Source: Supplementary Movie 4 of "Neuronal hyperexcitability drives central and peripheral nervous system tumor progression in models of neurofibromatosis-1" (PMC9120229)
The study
The authors culture central and peripheral neurons from mice carrying different germline Nf1 mutations, record their activity with multi-electrode arrays and calcium imaging, and test how drugs that act on ion channels or on RAS affect it.

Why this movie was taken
It is the untreated recording of a before/after pair. The cells are primary retinal ganglion cell (RGC) neurons from postnatal day 4-10 Nf1+/neo mice (one Nf1 copy inactivated by a neomycin cassette), depleted of microglia and imaged after 10 days in culture. This recording precedes tetrodotoxin (TTX, 1 µM, a blocker of neuronal activity); the companion Movie 5 follows it. All cells are loaded with the calcium dye Fluo-8 (shown in grey, brighter when calcium rises). Single panel, wide-field, ×10 objective. The methods give 15 images per second and a 1 × 1 mm field at 2048 × 2048 pixels; whether this 300 × 300 pixel, 300-frame file keeps that rate and the full field is not stated. No clock or scale bar.

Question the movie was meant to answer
What calcium activity, if any, do individual Nf1+/neo RGC neurons show before TTX is added?

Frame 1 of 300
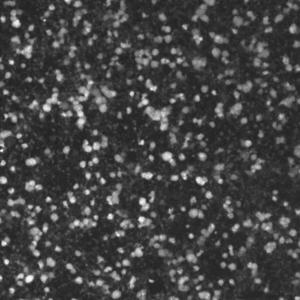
These are retinal ganglion cell neurons, the cells whose axons normally carry the retina's output to the brain, here dissociated and regrown for 10 days without their usual photoreceptor and bipolar-cell input. Any activity must therefore arise from their own excitability or from connections formed in the dish. When such a neuron spikes, sodium channels depolarise it, voltage-gated calcium channels open and calcium enters the soma; pumps and exchangers then clear it over a slower decay. Fluo-8 reports that calcium, not voltage, so a transient may represent one spike or a burst. TTX blocks most voltage-gated sodium channels, so the companion recording can test whether any transients depend on spikes.

These neurons have one inactivated Nf1 copy. Neurofibromin restrains RAS, and its reduction can alter excitability in other neurons; one genotype alone cannot show that here.

At the start, several hundred rounded somata hold the dye, some alone and many in clumps, with only faint signal between them where neurites probably run. Their brightness varies widely, but differences in dye loading, cell thickness, focus and resting calcium could all produce this. Fluo-8 also loads any remaining glia. A bright cell is not yet an active one; only change over time can show firing.

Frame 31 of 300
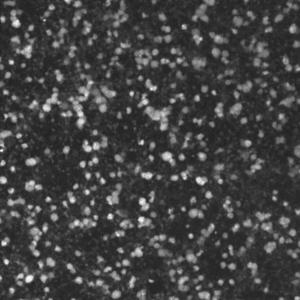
A small set of these neurons is already bursting together. Eighteen scattered somata, mostly far dimmer at rest than the cells around them, carry about one and a half times their resting Fluo-8 signal over the first few frames, fall back together by about frame 20, and start to rise together again at frame 30. If the file keeps 15 images per second, these are two population bursts about two seconds apart. The other several hundred cells hold a steady signal, so a change of lamp or focus cannot explain it.

Each rise probably reports a volley of spikes: voltage-gated calcium channels open in every soma that fires, then pumps and exchangers return calcium to rest within about a second. The active cells lie apart, not in one clump, so something must link them across the dish. Their own regrown axons and synapses are the likeliest link. In the intact young retina amacrine and later bipolar cells drive RGCs in waves; here that layered circuit is gone, yet collective firing has returned in a few cells.

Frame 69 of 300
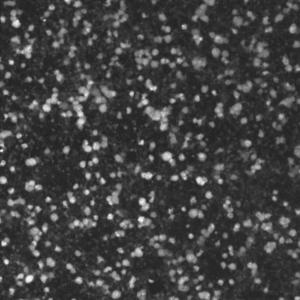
The same eighteen neurons complete their second shared burst: calcium peaks together near frame 36, halves in about five frames and is back near rest well before frame 69. If the rate is 15 images per second, the rise takes about 0.4 s and the half-decay about 0.35 s. The rise is long for one spike, which loads a soma within milliseconds, so each event is probably a train of spikes that keeps adding calcium until firing stops and clearance takes over.

Not all activity belongs to this group. One soma beside a brighter neighbour makes its own large transient, rising near frame 40 after the shared burst has peaked and falling by about frame 62, so cells can also fire alone. The bright cells and most clumps stay flat, so touching another soma is not enough to recruit a neuron.

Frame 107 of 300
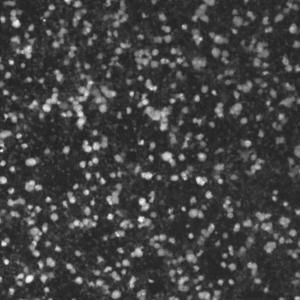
The connected neurons fire a third time, rising from frame 74 and peaking near frame 80, and all eighteen take part. If the rate is 15 images per second, that is about three seconds after the second burst. Clearance then returns them to rest by frame 107.

Their timing says how they are linked. The half-rise times of cells spread over nearly the whole field differ by no more than a frame or two, and no side of the dish leads consistently. Early retinal waves travel at about 0.45 mm per second in rabbit (PMC6508742) and would need roughly two seconds to cross a 1 mm field. Spikes carried along axons onto shared synapses fit this near-simultaneity; a diffusing messenger or a slow glial wave does not. Gap junctions, which synchronise neighbouring RGCs in the intact mouse retina (PMC3720567), would need a chain of contacts between these separated cells.

A few other cells follow their own time: one soma gives small rises between the shared bursts, and another makes a single small one near frame 100.

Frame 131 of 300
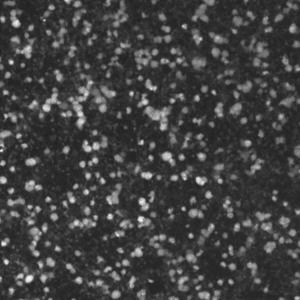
The network fires its fourth burst: the same eighteen somata rise at frame 114, peak near frame 120 and are almost back at rest by frame 131. If the rate is 15 images per second, only about 2.7 s separate its onset from the last one. A fixed membership burst after burst points to stable connections rather than chance coincidence.

A nineteenth, faint soma shows what partial membership looks like. It rises strongly with this burst, as it did with the second, but only weakly with the third. Its synaptic drive probably sits near threshold, so it sometimes spikes fully and sometimes hardly at all. A small off-beat transient in another cell near frame 127 shows that not every excitable neuron follows the group.

The members are about one in twenty of the visible somata. The silent majority may lack enough inputs, sit further below spike threshold, or be other cell types or unhealthy cells; the dye alone cannot tell these apart.

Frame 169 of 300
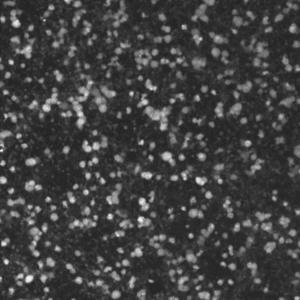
After their longest pause so far, the connected neurons burst a fifth time, rising together at frame 162 and standing at their shared calcium peak in frames 168-169. The onset-to-onset interval is 48 frames, against 40 for the previous one, so the rhythm is regular but not clock-like. If the rate is 15 images per second, the group fires about once every three seconds.

Such a rhythm usually needs a process that ends each burst and another that slowly restores readiness. Calcium-activated potassium current and depletion of synaptic vesicles could end it; recovery of either, perhaps helped by a depolarising pacemaker current such as that of HCN channels, could set the pause. The movie cannot separate these. Between bursts the members stay near a low, flat baseline, with no slow calcium ramp leading into the next event, so any build-up toward threshold does not load the soma with visible calcium.

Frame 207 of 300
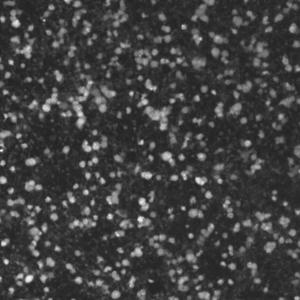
The fifth burst decays and a sixth begins: the eighteen members clear their calcium to rest by about frame 190, then rise together from frame 202 and are close to their peak at frame 207. Calcium falls steeply at first and more slowly near rest, as expected when pumps and exchangers work on a load that is no longer being renewed.

The form of these events bears on their source. Store release and glial calcium waves in other preparations usually last seconds and spread from cell to cell; here the rises are abrupt, brief, repeated and shared by cells far apart, which favours spiking neurons. A slow contribution from stores cannot be excluded, and a few brighter somata do drift in signal over tens of frames. Several of these also shift or change outline, so their drift is not safe evidence of calcium change.

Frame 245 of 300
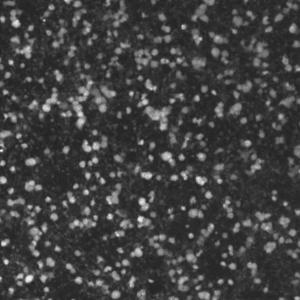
The members peak in their sixth burst near frame 209, return to rest, and at frame 243 start a seventh, so at frame 245 they are part-way up. The interval, about 41 frames, is close to the earlier ones; if the rate is 15 images per second, the rhythm has held at roughly one burst every three seconds for sixteen seconds.

The participants still differ from the bright cells around them. Most are dim between bursts, so low resting calcium or light dye loading goes with the ability to produce a visible transient. Low resting calcium would suit healthy neurons with working clearance, while some steadily bright somata may be unhealthy or heavily loaded cells in which the dye buffers and hides each influx. A depolarising stimulus such as high potassium would show which of the silent cells can still respond.

The typical soma has lost about a tenth of its Fluo-8 signal since the start, across nearly the whole culture. That is probably bleaching rather than a fall in calcium.

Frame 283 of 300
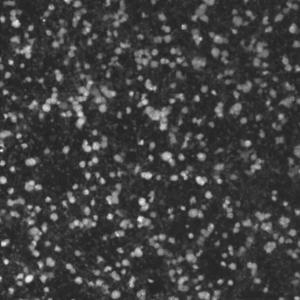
The seventh burst peaks near frame 249 in all eighteen members and is cleared within about a second, if the rate is 15 images per second, so frame 283 catches the group at rest between events. A view of this moment alone would miss the activity entirely: the neurons spend more than half of each cycle near resting calcium.

The bursts give the companion recording something definite to test. If they are volleys of sodium spikes passed between cells, TTX should abolish the rises in every member together. If calcium channels or stores could drive them without spikes, some should survive. In hippocampal cultures made hyperactive by magnesium withdrawal, TTX ended synchronous calcium oscillations (PMC8167095). The nineteenth cell again follows only weakly, and the off-beat cell keeps its own small transients, so the culture holds one main synchronised group and a few neurons loosely tied or unconnected to it.

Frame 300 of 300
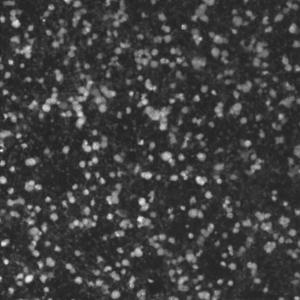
The recording ends during the eighth shared burst: the same eighteen neurons rise together at frame 289, peak near frame 294 and are still clearing calcium at frame 300. If the file keeps 15 images per second, eight bursts fall in twenty seconds.

The network has therefore kept its members and its rhythm to the end. The rise in each soma is about a quarter smaller than in the second burst. The culture-wide fade of the dye accounts for part of that; the rest may mean fewer spikes per burst or less calcium entry per spike, as when channels or synapses tire.

For the question asked, a minority of these Nf1+/neo RGC neurons show large, rhythmic and synchronous calcium transients before TTX, while most cells show none. Synchrony across separate somata points to connections regrown in the dish, probably synaptic. Whether losing one Nf1 copy makes such bursting stronger or more frequent needs wild-type cultures measured in the same way.

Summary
Retinal ganglion cells signal by spiking. Sodium channels depolarise the soma, voltage-gated calcium channels open, and pumps and exchangers then clear the calcium; Fluo-8 reports that calcium, not the spike itself. In this culture several hundred somata lack their normal photoreceptor and bipolar-cell drive, so firing must come from intrinsic excitability or connections made in the dish.

Eighteen scattered somata, about one in twenty, burst together eight times. Their calcium is already high in frames 1-6 and peaks again near frames 36, 80, 120, 168, 209, 249 and 294 (about 2.3, 5.3, 7.9, 11.1, 13.9, 16.5 and 19.5 s if the file keeps 15 images per second). Onsets from the second burst on are 40-48 frames apart, roughly three seconds. Each burst lifts a typical member to about 1.4-1.6 times its resting signal within some six frames and halves in five or six more. The members rise within a frame or two of each other, with no consistent direction of spread.

This fits volleys of spikes shared through axons and synapses, each ended and reset by slower recovery processes that the movie does not identify. One further cell joins unevenly and a few fire out of step. The other somata show no such bursts.

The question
Yes: individual Nf1+/neo neurons show clear calcium activity before TTX, in a synchronised minority. The bursts are easily overlooked because most members are dim and their neighbours bright. In the companion recording of the same field after TTX (Movie 5), the same cells lose these bursts and no shared rhythm remains. That supports spike-driven activity, though a before/after pair without a vehicle control cannot exclude rundown. The silence of the other cells is only silence of the soma at this resolution. The pair does not show what the missing Nf1 copy does. The study's wild-type RGC movie also contains partly synchronous transients, in about a dozen somata, and other untreated Nf1+/neo movies vary widely, so one field per condition cannot settle the comparison.

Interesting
1. Most active cells are among the dimmest at rest, while the brightest stay flat. Active neurons may have low resting calcium or light loading, and bright ones may be unhealthy, heavily buffered, or other cell types such as amacrine cells or glia. I am confident of the pattern, not its cause. A ratiometric dye, a viability dye, RBPMS and glial staining, and high-potassium stimulation would separate these.

2. One faint soma joins some bursts strongly and others weakly, and another makes small transients between bursts. The first probably receives input near threshold; the second may be outside the network or an independent pacemaker. Confidence is moderate. Blocking glutamate receptors or gap junctions would show whether the group falls apart into independently firing cells.

3. A few somata shift or change outline, not all in the same direction, and their signal drifts by up to about a quarter as they do. Neurite tension or loose attachment could move them. Confidence is low. Tracking cells with a neurite label would test it; these slow drifts should not be counted as calcium transients.

